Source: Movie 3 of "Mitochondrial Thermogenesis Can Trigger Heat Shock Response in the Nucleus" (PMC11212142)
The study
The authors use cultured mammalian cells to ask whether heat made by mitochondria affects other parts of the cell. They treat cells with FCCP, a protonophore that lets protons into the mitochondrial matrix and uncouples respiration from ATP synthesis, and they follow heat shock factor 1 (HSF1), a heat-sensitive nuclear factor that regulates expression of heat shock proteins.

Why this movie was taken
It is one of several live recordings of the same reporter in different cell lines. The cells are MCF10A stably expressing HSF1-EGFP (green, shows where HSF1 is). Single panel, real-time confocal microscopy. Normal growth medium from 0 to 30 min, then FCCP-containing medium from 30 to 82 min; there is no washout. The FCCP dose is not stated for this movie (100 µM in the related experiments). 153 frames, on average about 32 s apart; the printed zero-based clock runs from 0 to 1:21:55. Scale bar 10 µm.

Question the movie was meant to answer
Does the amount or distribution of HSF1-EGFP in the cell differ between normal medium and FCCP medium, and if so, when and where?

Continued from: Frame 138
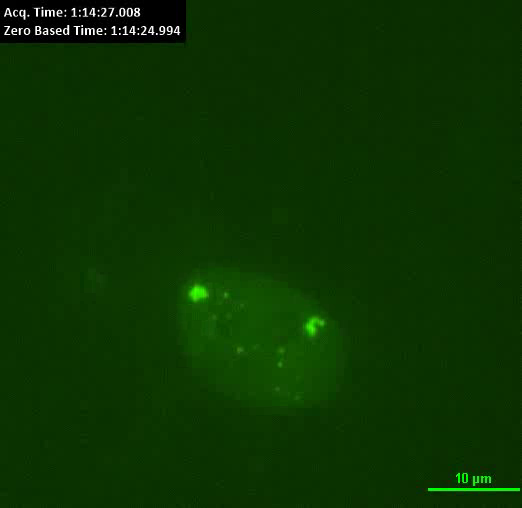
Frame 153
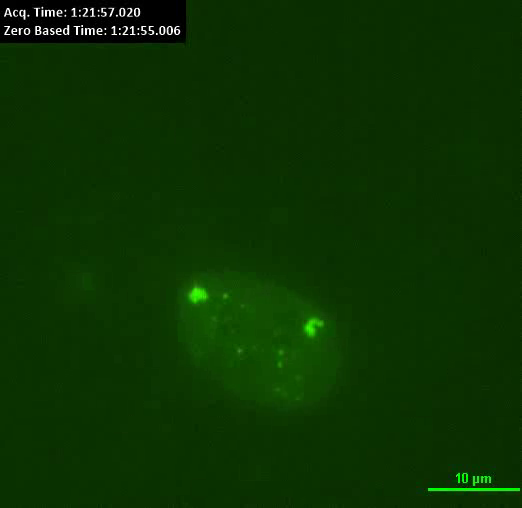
HSF1 remains gathered at fixed nuclear sites to the end of the recording, about 52 minutes after the scheduled FCCP switch. The compact and hooked foci keep their size and spacing, and the cytoplasm around the nucleus shows no gain. The faint sites near the far nuclear end recur, which supports blur rather than HSF1 release as the cause of their fading at 74 minutes. Another weak point joins them from about 77 to 78 minutes and persists. The large foci are therefore steady, while HSF1 may still be filling weak sites, although a focus shift could also reveal one. The nucleoplasm now holds level relative to the cell-free field, so its earlier loss has stopped or slowed strongly.

Overall, HSF1 stays diffuse for 30 minutes, then clusters within minutes of FCCP and does not visibly recover. The diffuse nucleoplasmic signal ends about 40% below its level just before FCCP, about twice the loss that the early fading rate predicts, so HSF1 has probably been drawn out of the diffuse pool. Because one optical section, fading and wandering focus limit any total, a change in the cell's HSF1 amount is not shown. Mitochondrial heat is a plausible trigger, but temperature, ATP and pH are not reported here, and without washout this recording does not test reversibility.

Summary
HSF1 links protein-damaging stress to chaperone gene expression. From other work, chaperones restrain it at rest; when released, it trimerises and binds DNA. In this MCF10A nucleus, HSF1-EGFP stays diffuse through 30 minutes in normal medium, is sparse in nucleoli and forms no foci, even after a positional jump near 23 minutes. Within about two minutes of the scheduled FCCP switch, a focus appears near the nuclear edge beyond the smaller nucleolus; a second follows by 3 to 3.5 minutes beside the larger one. Both grow until about 41 minutes, pause until about 46, grow again until about 60, then nearly level off. Minor foci become widespread by 50–52 minutes, during the second growth phase, and a few weak sites still appear from about 69 and 78 minutes. The large foci, one hooked and one compact, hold their places and none dissolves by 82 minutes. They are probably nuclear stress bodies on satellite DNA. FCCP may trigger this through mitochondrial heat, ATP loss, acidification or protein damage, none of which is measured.

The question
The distribution clearly differs. HSF1 is diffuse at 0:02, 15:31 and 25:57, begins clustering between about 32 and 33.5 minutes, and is concentrated in fixed nuclear foci at 51:57 and 1:21:57. The movie answers this part clearly for one cell. Diffuse nucleoplasmic signal above the cell-free field falls about 9% in the first 22 minutes, but about 40% after FCCP, twice what that early fading predicts. Much of the fall coincides with the second growth of the foci, and nucleolar signal changes little, so real depletion of diffuse HSF1 is likely. The total amount is not settled: in this optical section the foci gain only about a sixth of the signal that the nucleus loses, so sites out of plane, bleaching, focus or true loss must account for the rest. A companion U2OS recording supports recruitment: in its brightest nucleus the diffuse signal falls by over a third as foci form, then almost fully returns when they dissolve after FCCP is withdrawn. The cause is not tested here: there is no vehicle-only medium change, temperature readout or washout.

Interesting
First, HSF1 fills sites in order: two large ones within minutes, minor ones later, with a pause between. This could reflect many binding repeats outcompeting weaker sites; lower-affinity pericentric sites are proposed from severely stressed or HSF1-overexpressing cells (PMC9032817). I am fairly confident of the order, less so of the latest additions because focus wandered. Z-stacks with satellite III and chaperone-gene DNA labels would test it.

Second, the hooked focus keeps its shape for over 30 minutes while the other stays compact. HSF1 may follow differently folded chromatin at two homologous loci. The shape is convincing; the explanation is a guess. DNA FISH and bleaching recovery could separate a chromatin scaffold from a gel-like condensate.

Third, a faint patch outside the nucleus emerges at about 26 to 29 minutes, before FCCP, and moves steadily away, ending about 4 µm farther from the nuclear centre. FCCP therefore did not start it. It could be a cytoplasmic body holding HSF1, an autofluorescent vesicle or debris. I am confident of the timing and movement, not of its identity. Untransfected cells, a lysosome marker and HSF1 immunostaining would distinguish these.

